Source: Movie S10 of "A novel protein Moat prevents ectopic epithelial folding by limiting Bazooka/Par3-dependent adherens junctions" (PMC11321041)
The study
The authors characterise a previously undescribed gene, moat, in early Drosophila embryos, and ask how contractile myosin and adherens junction levels across a tissue relate to cell shape change during epithelial folding at gastrulation.

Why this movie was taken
To follow mesoderm cells at different distances from the ventral midline (VM, arrowhead). Live confocal imaging, en face view; top panel wild type, bottom panel moat-/- mutant. The grey signal is E-Cad::GFP, which marks adherens junctions as bright puncta and cell outlines as dimmer lines. Coloured outlines are tracked cell rows on both sides of the midline, numbered outward from it: row 2 cyan, row 4 yellow, row 6 magenta. For this type of tracking the methods give one z-stack every 30 s, image flattening to correct for embryo curvature, and area measurement 4 µm below the apical surface; 12 frames here. No clock or scale bar is visible in the frames supplied.

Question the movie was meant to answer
How does the apical area of cells in each row change over time, in wild type and in moat mutants?

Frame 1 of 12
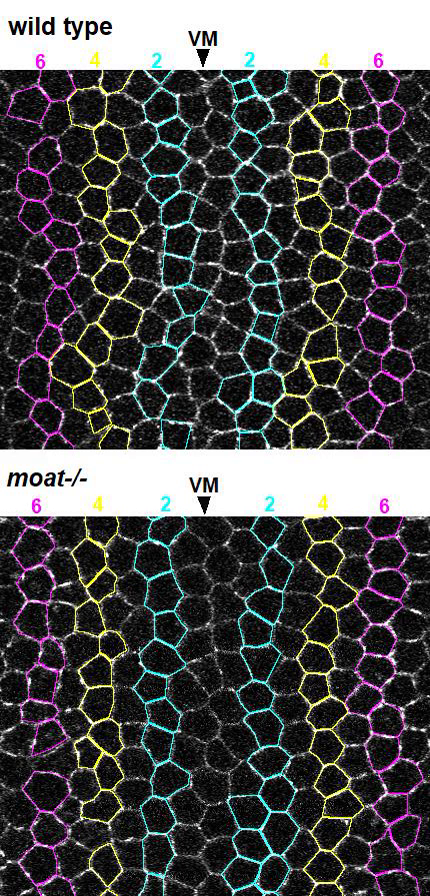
This is the ventral epithelium of a gastrulating embryo, a single sheet of prospective mesoderm joined by E-Cadherin adherens junctions. From other work, Twist and Snail drive Fog and T48 expression here; RhoGEF2 and Rho1 then activate apical actomyosin, which pulls on the junctions and shrinks the cell apices. Contractility is strongest near the ventral midline and falls off laterally, so the inner cells normally constrict and fold inward while the outer mesoderm cells stretch toward them. Tracking rows 2, 4 and 6 asks how this graded response depends on contractile force and junction levels, and what losing moat does to it.

Both sheets are still at or close to the start, with polygonal cells of variable size, no narrowed midline band and no stretched row 6, so tension is probably not yet strongly graded. The two embryos already differ, though. Row 2 cells in moat are about 15% larger than its row 4 cells, whereas wild-type row 2 is about 10% smaller than its row 4. In wild type, E-Cad::GFP puncta decorate cell borders right across the midline, whereas the moat mutant has faint, puncta-poor borders between its row 2 cells and brighter ones laterally. This suggests fewer midline junctions in this plane before shape change, although junctions lying at another depth, or the two embryos being at slightly different stages, could contribute.

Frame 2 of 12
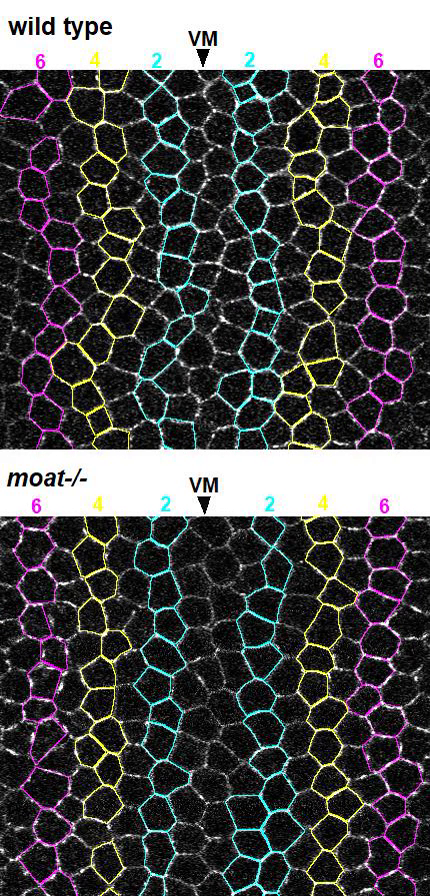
Neither sheet has begun sustained constriction: rows 2, 4 and 6 keep broadly their starting areas, and the row 2 cells on either side of the midline have not drawn together. What the wild-type cells do is adjust their outlines. One row 2 cell that was nearly triangular becomes a rounder polygon, for example, while its tracked neighbours stay in place, so borders shift in length without cells visibly trading places. In other work, mesoderm apices at this stage show weak, reversible actomyosin pulses before shrinkage is stabilised (PMC4445457); such pulses are a probable source of these changes, but myosin is not imaged here.

The E-Cadherin difference persists. Wild-type borders across the midline still carry puncta, while those between the moat row 2 cells remain faint and lateral borders brighter. This makes a momentary fluctuation less likely, though not a difference in junction depth. Since neither genotype has started to lose row 2 area, the junction pattern differs before constriction begins in either embryo.

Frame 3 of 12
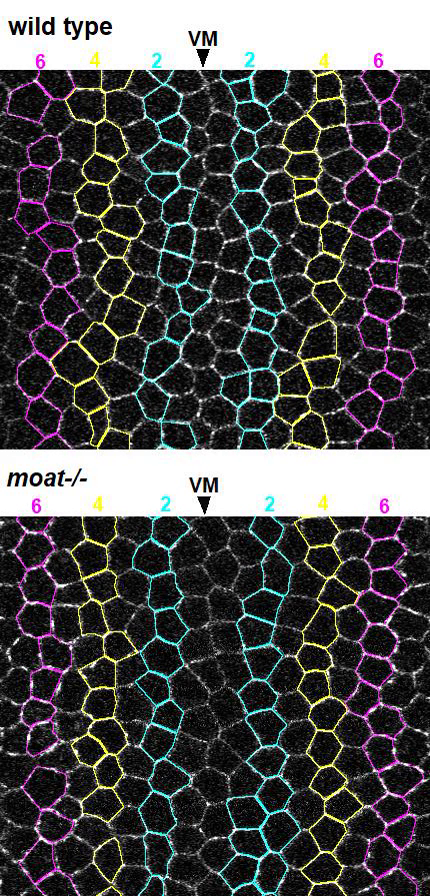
The mesoderm is still in its pre-constriction phase in both genotypes. Row 2 cells have not shrunk as a group, the midline band between them is as wide as before, and row 6 cells are not stretched toward it. Wild-type cells keep remodelling individual borders while holding their neighbours: a row 2 cell that was a rounded polygon is now drawn to a point toward the midline, and adjacent row 2 cells keep their size. Such a change, with no lasting loss of area across the row, fits weak, unratcheted contractions, in which actomyosin tugs on junctions but the shortening is probably not yet held; small tracing differences could contribute.

Wild-type midline borders retain E-Cadherin puncta, whereas moat midline borders remain faint and lateral ones brighter. The mutant's weaker midline junction signal therefore persists while row 2 keeps its starting area in both genotypes, so it is not simply a consequence of failed constriction.

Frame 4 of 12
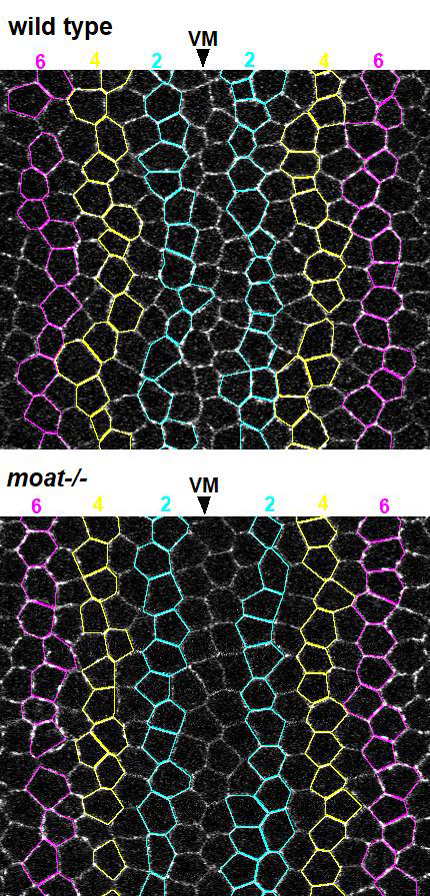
The mesoderm still has not moved into coordinated constriction. In both genotypes the two row 2 populations remain about as far apart as before, and row 6 is not stretched toward the midline.

Wild-type row 2 cells continue to reshape unevenly. One large cell enlarges and lengthens along the anterior-posterior axis, tapering toward the next cell, which loses nearly a quarter of its area, while their shared contact persists. This fits neighbours pulling unequally on common junctions, so that gains and losses of area offset each other across the row. A small boxy cell further along the same row also becomes more compact, as it has over each interval so far, so some shrinkage is already being kept in single cells. The cell drawn to a point toward the midline stays pointed, so not every deformation relaxes by the next frame; my earlier suggestion that shortening is not yet held applies to row-wide area rather than to every border.

The moat cells keep their contacts and similar areas despite persistently faint midline E-Cadherin. Their weaker junction signal is therefore still compatible with an intact, cohesive sheet, at least before strong tension tests it.

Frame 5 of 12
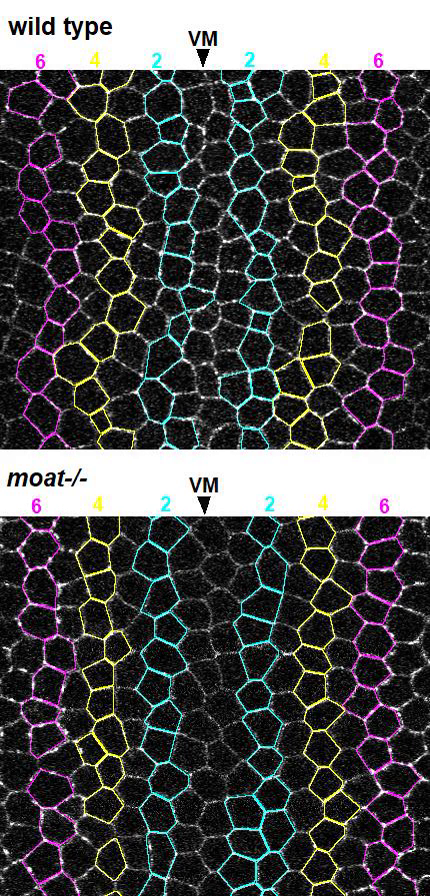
The mesoderm still shows no sustained, graded constriction. Row 2 cells keep about the same distance across the midline in both genotypes, and row 6 is not stretched toward it. In moat, rows 4 and 6 on one flank shift very slightly toward the midline and row 6 opposite hardly less, while the opposite row 2 moves marginally outward. This is therefore not a uniform drift, but it is too small to count as convergence from one interval.

The moat sheet is mechanically active, however, with cells changing shape against each other. In row 4, a rounded cell becomes flatter and more angular while the neighbour it touches along the anterior-posterior axis lengthens. Their shared border persists, as in the wild-type exchanges seen earlier. This probably reflects unequal cortical tension transmitted through junctions that still hold, though passive deformation or tracing differences could contribute.

Wild-type row 2 keeps its midline-pointed cell without shrinking as a row, although its most compact cell loses area again. E-Cadherin remains faint at the moat midline and brighter laterally, so the junction difference still precedes any clear loss of apical area.

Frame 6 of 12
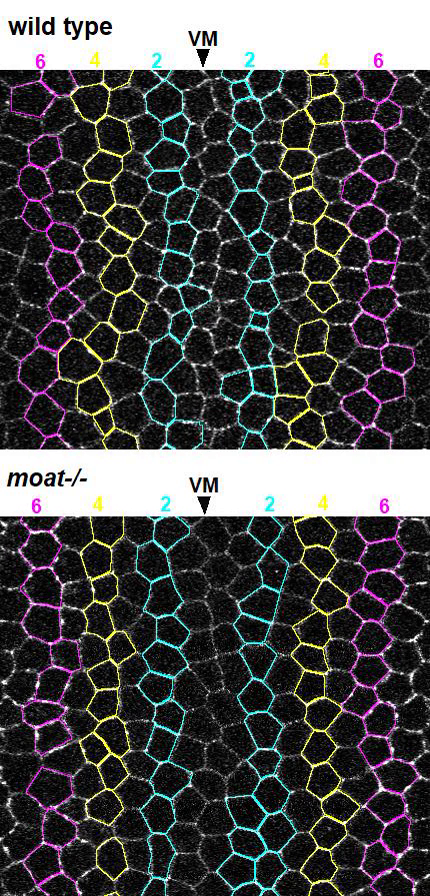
Both sheets now start to draw in very slightly. Rows 4 and 6 move inward on both flanks in wild type and in moat, by roughly a twentieth of a cell width per side, and because the two sides move in opposite directions this is tissue movement rather than drift. Tension is therefore probably already reaching the outer mesoderm, although row 6 is not stretched and the midline band has barely narrowed.

In wild type the most compact row 2 cell loses about another quarter of its area while the next cell along the anterior-posterior axis keeps its size and lengthens slightly. It has shrunk over every interval so far to about half its starting area, which fits a ratcheted series of contractions better than one reversible pulse. Other cells of its row also give up some area, leaving that row about 10% below its start, whereas the opposite row 2 is unchanged.

The moat cells adjust corners and borders too: one row 2 cell swaps a pointed lateral edge for a flatter one, and its neighbour's midline-facing border bows inward. Row 2 averages about 5% less area than before, close to the limit of what can be told from noise. Contacts persist despite faint midline E-Cadherin, so its lower level has not compromised cohesion.

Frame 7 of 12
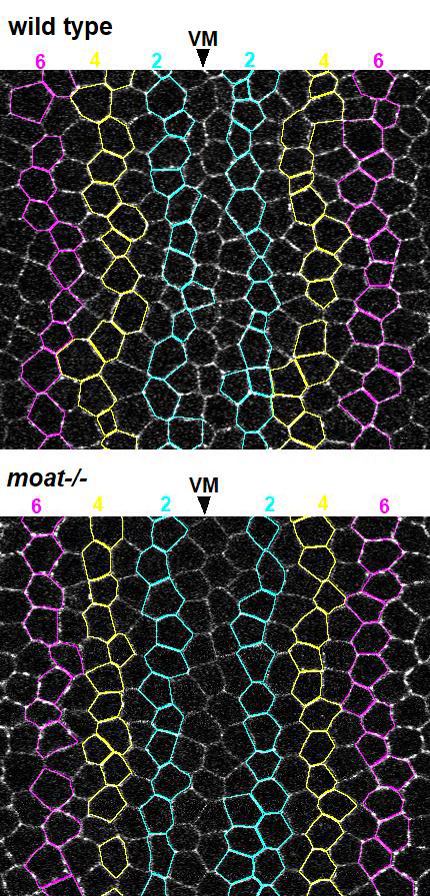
Wild-type row 2 is beginning to hold contraction, mainly on one flank: that row is now about 14% below its starting area while the opposite row 2 is still at its start. The compact cell stays small while its larger neighbour persists, so its loss outlasts single frames and fits a stabilised contraction better than tracing noise. A little further along the same row, two small cells pull their shared border down almost to a point as one tapers. Across the midline, the pointed row 2 cell becomes blunter, showing that deformations there still partly relax. Rows 4 and 6 keep moving inward on both flanks and the midline band narrows slightly; row 6 is not stretched. One large row 4 cell widens slightly toward row 6, but its row does not follow.

The moat sheet keeps pace. Its outer rows also edge inward on both sides, and row 2 averages about 8% below its start, shared fairly evenly between the flanks. One of its row 2 cells becomes slimmer and more regular. Midline E-Cadherin remains faint and contacts continuous. So far the genotypes differ less in how much row 2 shrinks than in how evenly: patchy in wild type, more uniform in moat.

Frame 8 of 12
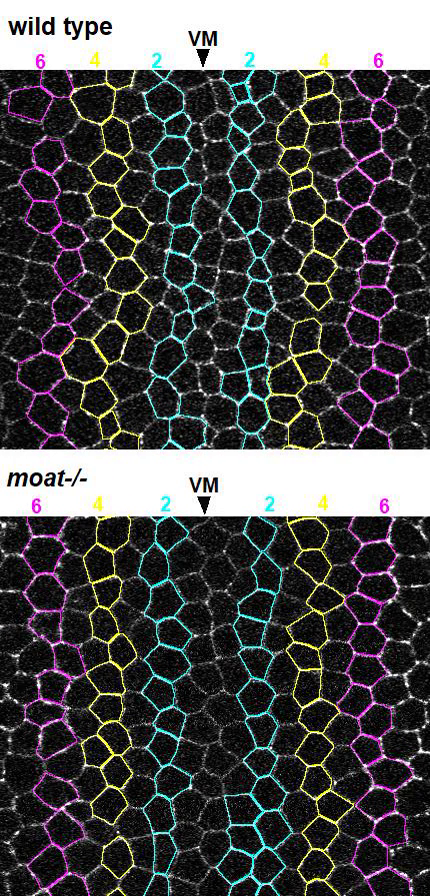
Wild-type row 2 now shows a row-level loss of apical area, averaging about 15% below its start, still mostly on one flank. In one cluster there, a boxy row 2 cell becomes narrower as its lateral border bows inward, and the rounded cell next to it along the anterior-posterior axis also slims mediolaterally. The row 4 cells touching them widen toward the midline. Elsewhere in the same row a cell loses about a third of its area. Row 2 is probably contracting more strongly than row 4 here and drawing out its neighbours through shared junctions; row 4 as a whole keeps its area, and row 6 is at most marginally larger. The opposite row 2 loses only a few percent. The compact cell stays small, and the midline-pointed cell sharpens again, so its blunting was transient.

In moat, row 2 is also clearly smaller than at the start, by about 12%, on both flanks. One cell tapers until its contact with the next is almost a point, and rows 4 and 6 continue inward on both sides about as fast as in wild type. Constriction has thus begun in the mutant at about the same frame, with midline E-Cadherin still faint.

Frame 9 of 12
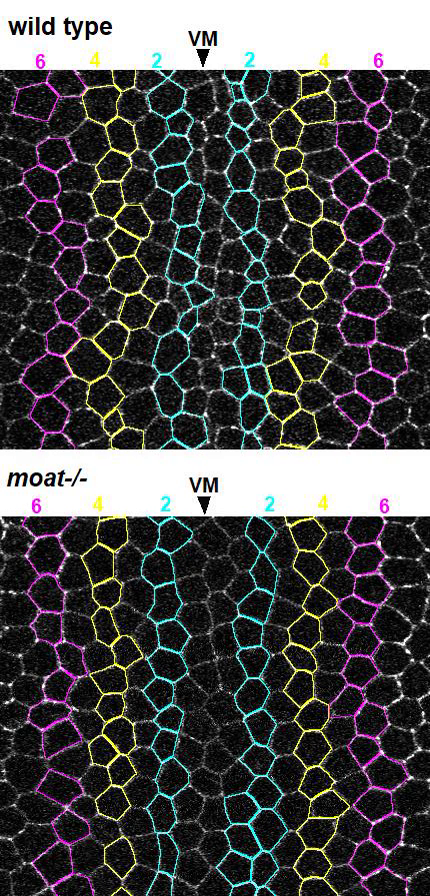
Convergence speeds up in both embryos. In wild type, rows 2, 4 and 6 move inward on both sides of the midline, rows 4 and 6 by about a tenth of a cell width each, and the band between the two row 2 populations becomes modestly narrower. Most tracked row 2 cells barely change width over this interval, so the untracked cells between them probably absorb much of the narrowing, as expected if contractility peaks at the midline. Junctions evidently transmit the pull across several cell diameters. One small row 2 cell tapers further. Row 6 cells begin to widen mediolaterally and average about 8% above their starting area, the first hint that the outer cells are being stretched.

In moat, the outer rows move inward just as far, and the two row 2 populations approach each other by about 5%, against 6% in wild type. Moat row 2 loses a little more area and now stands about 17% below its start, much as in wild type. Its faint midline E-Cadherin therefore does not yet accompany weaker or slower convergence. What moat lacks is the widening of row 6, whose area stays near its start.

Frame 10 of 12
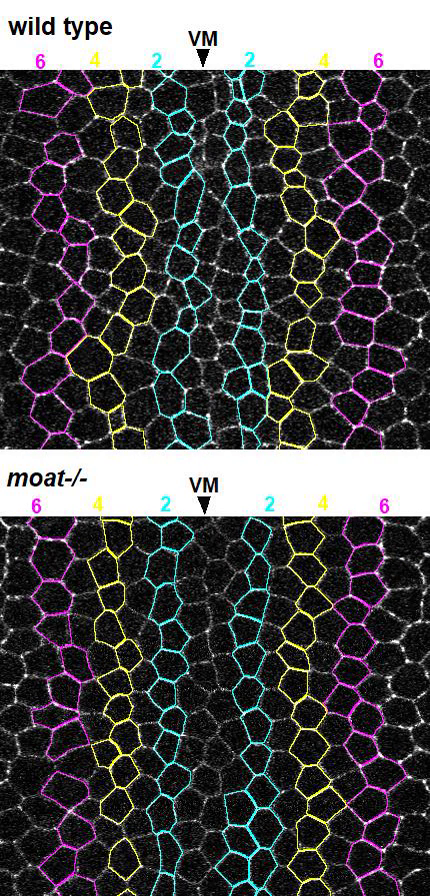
The wild-type mesoderm keeps converging. In the upper part of the field both row 2 populations move toward the midline and narrow the band between them again; lower down there is little row 2 movement, so convergence is uneven along the midline. Rows 4 and 6 move further than row 2 on both flanks, so the cells between rows 2 and 4 probably also give up some width. One row 2 cell becomes slimmer and clearly longer along the anterior-posterior axis as the next cell shrinks, and a row 2 cell opposite tapers. Mediolateral narrowing with little net area loss in that cell fits the anisotropic constriction known from other work, where tension along this axis resists shortening (PMC7054018). Across row 2 the loss is likewise mainly in width, with height nearly kept. Row 4 begins to lose area slightly, while about two thirds of row 6 cells are now larger than at the start, by 11% on average.

In moat, rows 4 and 6 move inward on both flanks at a similar rate and both row 2 populations follow, more than in wild type over this interval. Moat row 2 averages about 22% below its start, so the mutant is constricting despite faint midline E-Cadherin. Its row 6 still does not enlarge.

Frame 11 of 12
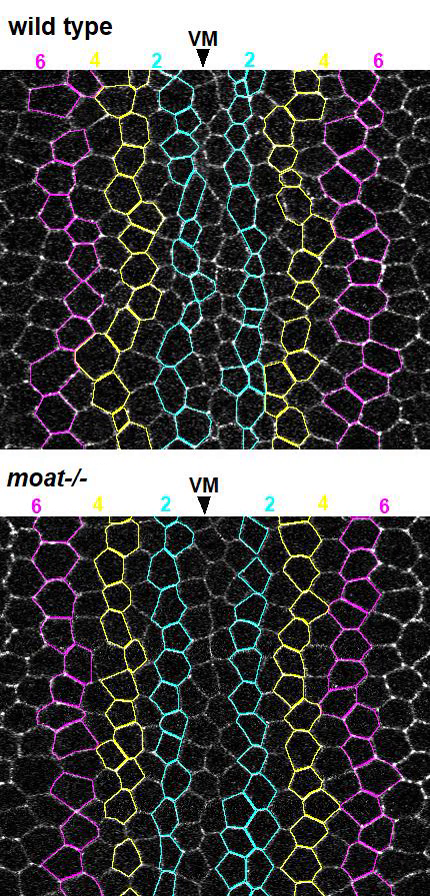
The second wild-type row 2 now catches up. On the flank moving most, a run of consecutive row 2 cells slims mediolaterally: the elongated cell from the last interval narrows further without lengthening, and the small cells on either side of it shrink, so the row drops by about 10% of its starting area in one interval. The opposite row 2, which had constricted earlier, barely changes here, and larger cells persist further along the row, so recruitment is uneven in time as well as place. Neighbouring row 4 cells mostly keep their size on this flank while being carried inward, whereas row 4 opposite shrinks, and row 6 is now about 14% above its start. Together these make a graded response, probably because stronger apical actomyosin near the midline pulls on less contractile lateral cells through shared junctions.

In moat, rows 4 and 6 shift inward on both flanks by about a seventh of a cell width per side, row 2 follows, and the midline band narrows as much as in wild type. Row 2 averages a quarter below its start, matching wild type, with midline E-Cadherin still faint. The difference lies in the outer rows: row 6 has not widened, so the mutant's area response is graded less steeply.

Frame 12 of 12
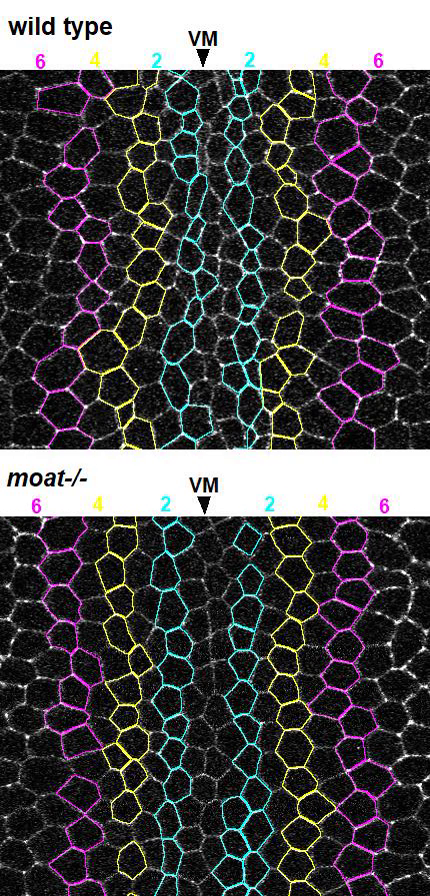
Wild-type row 2 extends its loss of apical area, reaching about two thirds of its starting area on both flanks. On the more active flank, two further cells above the elongated one clearly narrow, and the elongated cell now becomes both slimmer and shorter, so it loses area as well as changing shape. This probably means that medial apical actomyosin shrinks these apices while junctions draw in rows 4 and 6. The opposite row 2 shrinks a little more as well. Row 4 averages about 15% below its start, although one of its cells slims and lengthens, and row 6 is stretched as it is carried inward: about four fifths of its cells are larger than at the start, by 18% on average and mainly in mediolateral width. The gradient from shrinking to stretching cells is now present across the tracked rows, though still patchy cell by cell.

In moat, row 2 also narrows on both flanks, ending about 30% below its start, and its two populations approach by as much as in wild type. Row 4 ends about 15% smaller, but row 6 stays close to or slightly below its starting area. Midline junctions stay faint yet connected. The mutant therefore constricts its inner rows with similar timing, but does not stretch row 6 by the last frame.

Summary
The mesoderm is one cohesive sheet. From other work, apical actomyosin, strongest near the ventral midline, pulls on E-Cadherin junctions, so medial cells constrict and draw lateral cells inward. If frames are 30 s apart (no clock confirms this), the movie covers about 5.5 min. In both genotypes, cells first exchanged shape with neighbours without row-wide change (frames 1-5, 0-2 min), the outer rows began to move inward around frame 6 (2.5 min), row 2 had clearly lost area by frame 8 (3.5 min), and convergence sped up from frame 9 (4 min). In wild type one row 2 flank constricted first and the other caught up in frames 10-12.

The moat sheet began with fainter midline junctions, brighter lateral ones and larger row 2 cells, and stayed connected. It converged about as fast as wild type: the distance between the two row 2 populations fell by about 29%, against 34%, and between the row 4 populations by about 25%, against 29%. Neither embryo visibly invaginated, though a view at one depth would show this poorly.

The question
Relative to the first three frames, wild-type row 2 ends at about 0.67 of its area, row 4 at 0.85 and row 6 at 1.18, with row 2 narrowing and row 6 widening mainly mediolaterally. In moat, row 2 ends at about 0.70 and row 4 at 0.86, with similar timing, but row 6 stays near its start (0.94-1.0; bright puncta make these outlines harder to follow). So the clearest difference is not weaker row 2 constriction but the missing stretch of row 6, which makes the mutant's gradient shallower. One explanation is that contractile force or resistance is spread more evenly across the moat tissue; myosin is not imaged, so this is a guess. One embryo per genotype, uncertain staging and an early endpoint limit the comparison, and outlines 4 µm below the apex may miss changes nearer the surface.

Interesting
1. In both genotypes the untracked strip between rows 2 and 4 narrows by about 30%, while that between rows 4 and 6 hardly changes. Constriction probably reaches row 3 and fades by row 5 in both. I am confident of the narrowing, less of its cause. Tracking every row with myosin imaging would test where contractility ends.

2. Bright E-Cadherin puncta between rows 2 and 4 weaken by the last frame in both genotypes, at least as much in wild type, while the most lateral borders in view stay as bright or brighter. Bleaching alone therefore does not explain it. In other work, mesoderm junctions are pulled apically by actomyosin (PMC7054018), which would take them out of this plane and may also contribute to the faint moat midline; disassembly remains possible. Row-by-row intensity through full z-stacks, with a membrane marker, would test it.

3. Wild-type row 2 is much more uneven than moat row 2. Its cells end between about a third and all of their starting area, and the spread of cell size roughly doubles; moat cells start more alike and shrink more uniformly. Slight differences in contractility may be amplified as strong cells stretch weak ones, and moat may dampen this. This is tentative. Correlating each cell's myosin with later area, then laser-ablating small cells, would test it.

